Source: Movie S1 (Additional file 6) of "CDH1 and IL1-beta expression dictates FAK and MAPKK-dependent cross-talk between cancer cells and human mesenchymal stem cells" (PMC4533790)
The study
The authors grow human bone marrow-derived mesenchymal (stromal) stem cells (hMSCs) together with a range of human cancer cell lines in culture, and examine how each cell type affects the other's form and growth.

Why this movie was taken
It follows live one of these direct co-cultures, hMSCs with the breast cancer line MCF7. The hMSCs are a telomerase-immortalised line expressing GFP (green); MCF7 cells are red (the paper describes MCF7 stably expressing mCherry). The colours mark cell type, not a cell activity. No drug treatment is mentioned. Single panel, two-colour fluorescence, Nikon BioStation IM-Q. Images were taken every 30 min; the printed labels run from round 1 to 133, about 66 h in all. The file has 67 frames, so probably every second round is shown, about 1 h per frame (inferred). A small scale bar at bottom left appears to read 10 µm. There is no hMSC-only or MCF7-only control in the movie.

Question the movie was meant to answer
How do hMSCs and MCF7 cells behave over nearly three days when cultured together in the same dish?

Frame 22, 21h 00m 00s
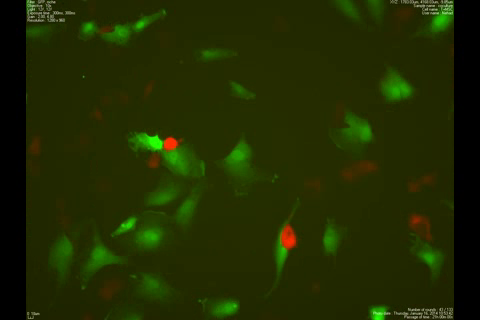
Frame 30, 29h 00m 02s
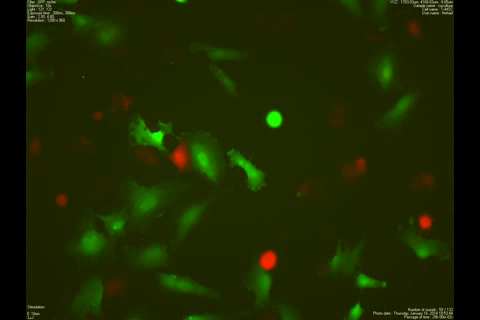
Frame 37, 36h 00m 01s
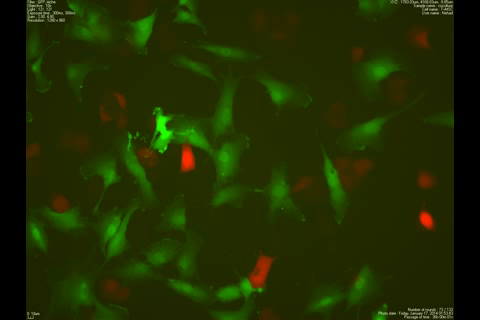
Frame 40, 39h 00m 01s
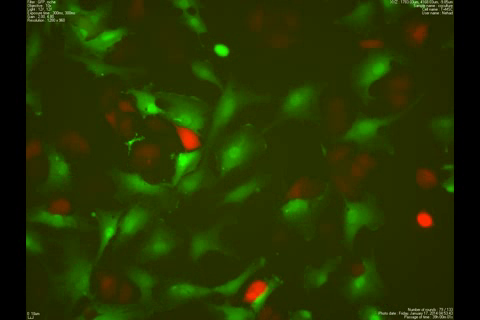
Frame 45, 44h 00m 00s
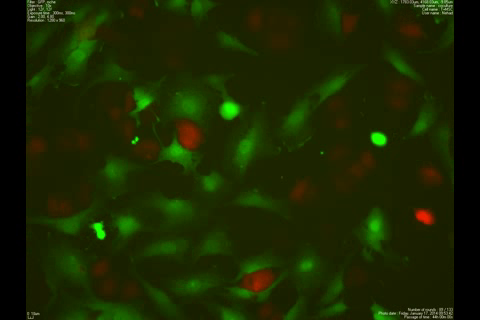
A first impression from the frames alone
A persistent GFP+mCherry cell, possibly traceable to an MCF7 body under an hMSC cluster from about 20 h. Seen: at about 20-26 h a small mCherry body lies within or under the stretched hMSC cluster in this corner. From about 43-45 h a cell at nearly the same place carries both markers over its whole outline. It caps a rounded hMSC at 47 h, is compact at 49-50 h, and stays visible to the end as GFP weakens relative to mCherry. Other overlaps in the movie last an hour or a few; this one lasts about 20 h and moves as one outline. Inference: fusion, MCF7 uptake of hMSC material (GFP then being degraded or diluted), hMSC uptake of MCF7 material, or stable stacking. Continuity between the 20-26 h body and the later cell is a guess across sparsely sampled frames. From other work, MSC-tumour cell fusion and cell-in-cell uptake are both known but uncommon.

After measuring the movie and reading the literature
One cell keeps both tumour and stem-cell colours
In one film of red breast cancer cells growing with green stem cells, one cell carries both colours together for about a day, as a fusion of the two cell types would, but how it arose is not settled.

What is missing comes first: the film has no nuclear label, no depth and no 30-min frames, and there is no second movie. Fusion cannot be proved from it. The paper's own cytometry does not support fusion as a common event.

What is seen is one cell, in one film. From about 42 h to the end at 66 h a cell in the upper-left corner carries both the hMSC green and the MCF7 red. Its red/green ratio rises from 0.22 at frame 42 to 1.36 at 51 and 1.89 at 67, while other hMSCs stay near 0.06. It caps a rounded hMSC, becomes compact and spreads again. At frames 50-54 its red and green line profiles superimpose, though whole-outline overlap is high in only 2 of 5 frames tested. Bleed-through is too weak to explain either colour.

Its origin is less sure. An MCF7 lies between two hMSCs until frame 27 and is gone at 28; the right-hand hMSC's ratio goes from 0.03 to 0.18 in that step, 1 of 3 rises above 0.1 among 323 pairs. The left-hand hMSC does not change. This would fit mixing of cytoplasm within an hour. But the red at frames 28-34 is close to the noise of other green pixels, its spread and slope are uneven, and the MCF7 was already fading. Another hMSC reached a ratio of 0.40 with an MCF7 hidden beneath or above it, which then slid out. Several hMSCs crowd the corner at frames 33-42, so the link from early to late cell is a guess supported by a faint path. The late red also exceeds what the lost MCF7 held, so it needs new synthesis or another source.

Fusion remains the single best reading, at about 0.4; uptake and an unrelated early event follow at about 0.2 each. Both passing overlaps that I followed came apart within hours; four other two-colour patches were not followed.

Fusion of MSC with breast cancer cells is known, including MCF-7-derived clones and at 0.2-1% for another line. A rare hybrid here would qualify, not overturn, the paper's statement. The original frames for 27-28 and 33-44, then two nuclear colours and sorting, would decide.

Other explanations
1. Uptake of one cell by the other, about 0.2. For: contact; green declines relative to red, as digestion of hMSC material in an MCF7 would give. Against: profiles match across the body and red rises. A swallowed body filling over 80% of the outline cannot be excluded.

2. Early event unrelated: the MCF7 hid under or over the hMSC, left focus or died, and the late double-positive cell has another origin, about 0.2. For: look-alike near (389,76), crowding at 33-42, fading beforehand. Against: smooth residual path.

3. Stable stacking, with the same MCF7 hidden from frame 28 and showing from 43, about 0.12. For: the look-alike shows that a hidden MCF7 can tint an hMSC for hours without a clear red patch. Against: both overlaps that I followed (2 of 2) came apart within hours, while this pair would have to keep one outline for about a day. Other two-colour patches in a check, near (200,150), (200,97), (273,164) and (252,290), were not followed, so I cannot say that this cell is the only lasting one.

4. Autofluorescence, bleed-through or codec smear, about 0.04. Bleed-through is too small and the signal moves with the cell for 24 frames. Autofluorescence has no control here.

5. Transduction of an hMSC by residual mCherry lentivirus, about 0.04. Gradual gain of red fits; a week of puromycin selection makes carry-over unlikely. Not tested.

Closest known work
Nearest, opened in passages: PMC9688235. Clones derived from RFP-tagged MCF-7, with human bone marrow MSC; frequent fusion reported as red cells with MSC shape. Same kind of pair; here both partners are labelled and one cell is followed hourly. What would be left as new is only the time course, and only if the early and late cells are the same.

Also opened in passages: PMC6412741 and PMC5795285, mCherry MDA-MB-231 with GFP MSC, double-fluorescing hybrids, 0.2-1% in the first; PMC7765946, immortalised MSC with MDA-MB-231 or HS578T; PMC10931070, prostate cancer and stromal cells, two-coloured cells by 12 h with real-time tracking; PMC3411834, LNCaP-stromal fusion, not filmed; PMC10561721, engulfment of MSC by breast cancer cells giving hybrids, the main rival.

Abstracts only: PMC6406489 and PMC8198754, hybrids in vivo and a dormant hybrid; PMC4480729, 10% of MCF-7 contacts with MSC led to MSC invasion.

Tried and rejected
Automatic tracking at frames 28-39 locked onto burnt-in text and was redone with a larger mask. Conservation of red across frames 27-28 failed as a test: box totals depend on the background patch, and the cell-level match in a check is weak. Two other two-colour cells, near (389,76) and (355,90), were passing overlaps; the first also shows that a hidden MCF7 can mimic the plateau. My earlier statement that overlaps always appear as compact patches is withdrawn, since this one did not at frames 29-32. The first reader placed the early body within or under the cluster; it lies mostly between two hMSCs, and no compact red is visible at frames 28-42. The search for lentiviral carry-over found nothing relevant.

